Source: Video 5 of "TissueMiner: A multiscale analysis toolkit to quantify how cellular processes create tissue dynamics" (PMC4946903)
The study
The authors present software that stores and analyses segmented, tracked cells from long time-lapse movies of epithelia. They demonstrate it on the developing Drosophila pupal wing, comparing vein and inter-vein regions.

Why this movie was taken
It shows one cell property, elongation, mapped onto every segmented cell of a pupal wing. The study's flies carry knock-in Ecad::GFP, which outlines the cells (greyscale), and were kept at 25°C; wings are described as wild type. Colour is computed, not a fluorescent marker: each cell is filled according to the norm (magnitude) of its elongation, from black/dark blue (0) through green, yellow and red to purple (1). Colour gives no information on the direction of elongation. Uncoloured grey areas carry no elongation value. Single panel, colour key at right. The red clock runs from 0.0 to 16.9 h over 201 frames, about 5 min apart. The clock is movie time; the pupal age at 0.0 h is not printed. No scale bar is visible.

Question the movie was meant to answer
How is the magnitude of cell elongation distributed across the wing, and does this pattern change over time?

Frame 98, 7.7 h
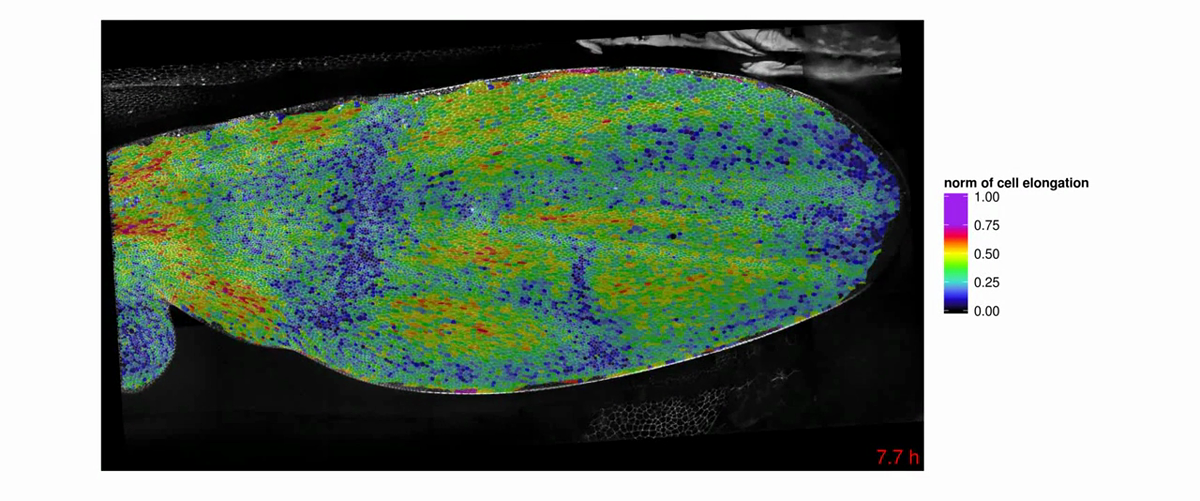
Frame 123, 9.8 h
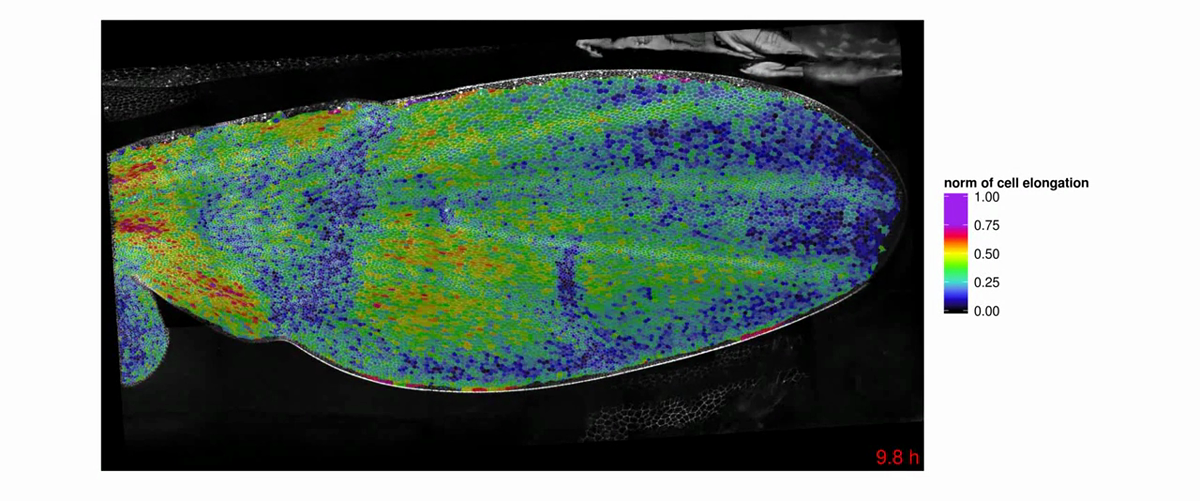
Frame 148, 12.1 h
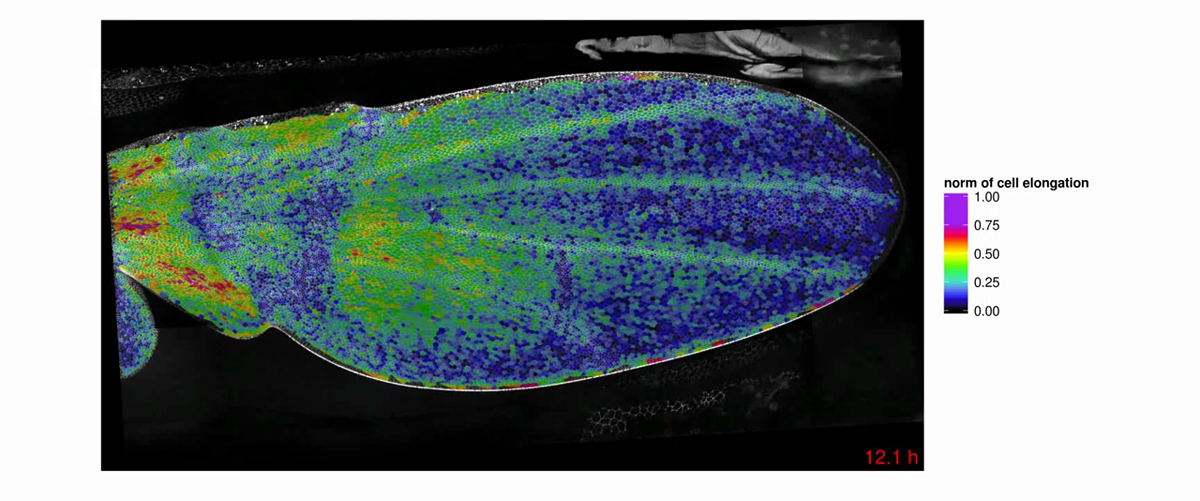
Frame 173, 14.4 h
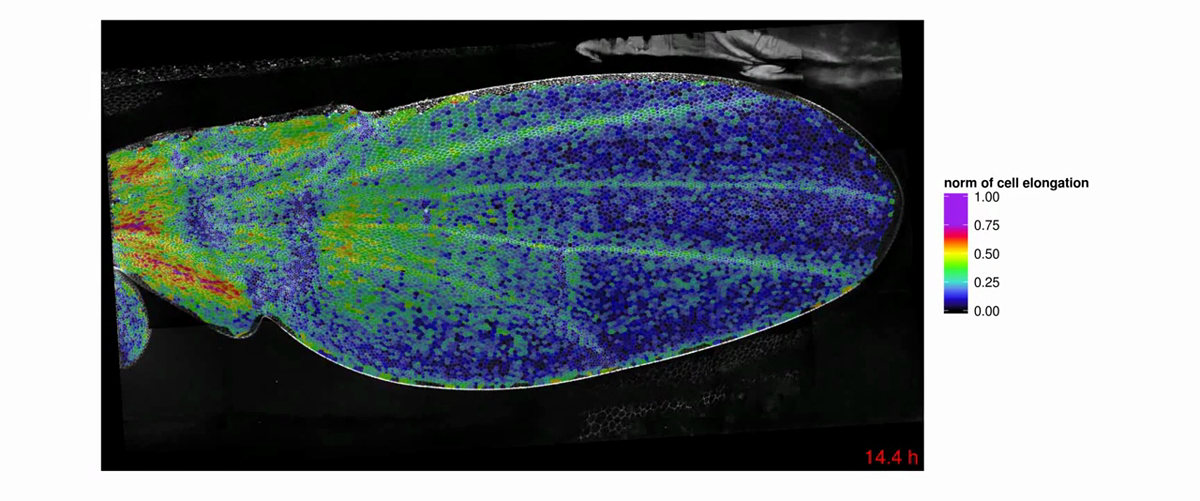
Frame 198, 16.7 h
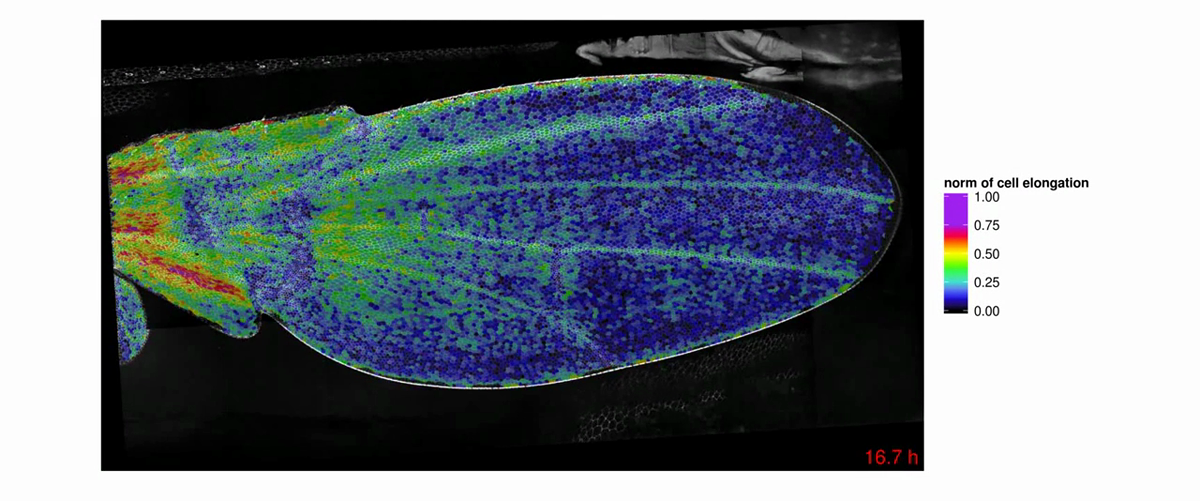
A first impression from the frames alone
The crossvein first appears as a line of nearly isotropic cells in highly stretched tissue. A narrow transverse line of near-isotropic cells becomes visible at about 6-7 h between two patches near peak stretch. This is before L2-L4 stand out clearly as elongated lines at about 8.6-9.8 h. It stays low as its flanks relax, and a mildly elongated column appears on its distal side from about 13.8 h. A load transmitted along the wing should pass through the line, so its cells are probably stiffer, freshly constricted or rearranging, or their constriction across the load masks the stretch. Crossvein specification by BMP signalling is known from other work. Whether this shape change precedes or follows that signal here is unknown.

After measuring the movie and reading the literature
Crossvein cells round up in stretched wing tissue
In one developing fly wing, the thin strip of cells that becomes the posterior crossvein narrows along the wing's length and its cells round up, while the tissue on both sides stays strongly stretched.

What could not be tested comes first. This is one crossvein in one wing; the other movies show the same wing. Tension, neighbour exchange on the line, BMP activity and mutants are absent, and two attempts to read the direction of elongation failed.

The observation itself holds. Tracking on the Ecad image leads the line to the posterior crossvein between L4 and L5. Its cells first elongate slightly with their neighbours, to 0.256 at frame 73, then round up to 0.16 by frame 103 and 0.13 by frame 123, while the flanks stay at about 0.35-0.42. At frame 103 the core is lower than both flanks in 12 of 12 rows. Compared with similar lines elsewhere, the dip is ordinary at frame 61, marginal at 73, unmatched at every sampled frame from 86 to 149, and ordinary again from 167. Video 9 labels frame 1 as 15.0 hAPF, so firm onset is at 21-22 hAPF. Longitudinal veins stand out as elongated later, and the late distal column is real.

The best explanation is constriction biased across the crossvein's width. Between frames 75 and 140 the strip shortens to 0.72 of its proximal-distal length and 0.90 of its anterior-posterior length. It shortens in 12 of 12 rows; 0 of 75 non-overlapping windows elsewhere shorten as much, and tissue about 60 px away lengthens to 1.23-1.24. The core fills with small cells and gains Ecad. Two results limit this. Small cells just distal to the line remain highly elongated, so size is not the cause by itself. And the first weak dip precedes clear shortening, so reduced stretching may contribute early. Tissue motion cannot separate active pulling from being pushed.

Of the first reader's options, 'freshly constricted' and constriction across the load are supported; 'stiffer' is unlikely as the main cause; 'rearranging' is untested. Published staining shows BMP signal faint here at 18 h and stronger at 20-24 h, so signalling probably begins before or alongside the shape change, across different studies.

The source paper reports the vein/inter-vein reversal, shows this line unlabelled in Figure 2B, and traces the crossvein band in Figure 1E-E', but pools it with other veins. Crossvein narrowing and apical constriction at 20-28 h are known. What remains new is the crossvein's own time course and its shortening along the stretch axis. Toddie-Moore 2022, possibly close, was not readable. This is a modest new detail of a known process.

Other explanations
1. Passive stiff inclusion. For: core elongation never exceeds 0.26, and a weak dip precedes shortening. Against: the core later falls to 0.13 and its strip shortens to 0.72 while surroundings lengthen. About 7% as the main cause; it may contribute early.

2. Rearrangement. For: neighbour exchange is frequent and turns PD-oriented from about 22 hAPF in the neighbouring regions (Fig. 4C and Fig. 4-supp. 1). Against: PD-oriented exchange alone should lengthen the strip along PD. AP-oriented exchange could shorten it but should not shorten its AP length too. Untested on the line. About 10% as the main cause.

3. Axis reversal (elongation crossing zero towards AP). For: late rise in the core (0.13 to 0.16) and the distal column. Direction test failed. Compatible with the best explanation.

4. Passive squeezing by neighbours rather than contraction of the strip. For: tissue motion cannot separate pulling from pushing. Against: neighbours are stretched along PD, not compressed in shape. About 15% for the origin of the force.

5. Colour artefact of small, bright cells. Against: longitudinal veins read 0.31-0.36 at frame 115 and small distal cells 0.40. About 3%.

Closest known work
NEAREST OPENED: PMC4946903 (source) for the pattern: same wing, general vein/inter-vein reversal, line visible in Fig. 2B, PCV band traced in Fig. 1E-E'. PMC8942417 (crossvein review) for the process: PCV zone appears about 18 h, constricts from broad to narrow at 20-28 h, with apical constriction after BMP signal.

LEFT AS NEW: the crossvein-specific time course of rounding, and the measurement that its strip shortens along PD (0.72) while surrounding tissue lengthens.

ALSO OPENED: PMC3605110 (BMP induces Crossveinless-C; PCV cells shorten apicobasally about 20-21 h; no planar elongation in passages read). PMC5096713 (pMad faint in the PCV at 18 h, stronger at 20-24 h; no planar elongation in passages read). PMC4574473 (wing stretch from hinge contraction; no crossvein analysis in passages returned).

NOT READ: Toddie-Moore et al. 2022 (Dev Biol; mechano-chemical feedback), cited by the review; not found in a search. It may hold part of this.

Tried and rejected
Direction of elongation from the Ecad image: structure tensor and Fourier anisotropy correlated poorly with the colour-coded norm (pooled r at most 0.22, single frames at most about 0.3), so nothing is claimed on direction. Video 6 and Video 11 bars are too coarse for the line. Video 7 shows nothing distinctive by eye. 'Small cells explain roundness' was rejected. 'Dip already exceptional at frame 61' was rejected. A check (import error) and a check (no output) were replaced.

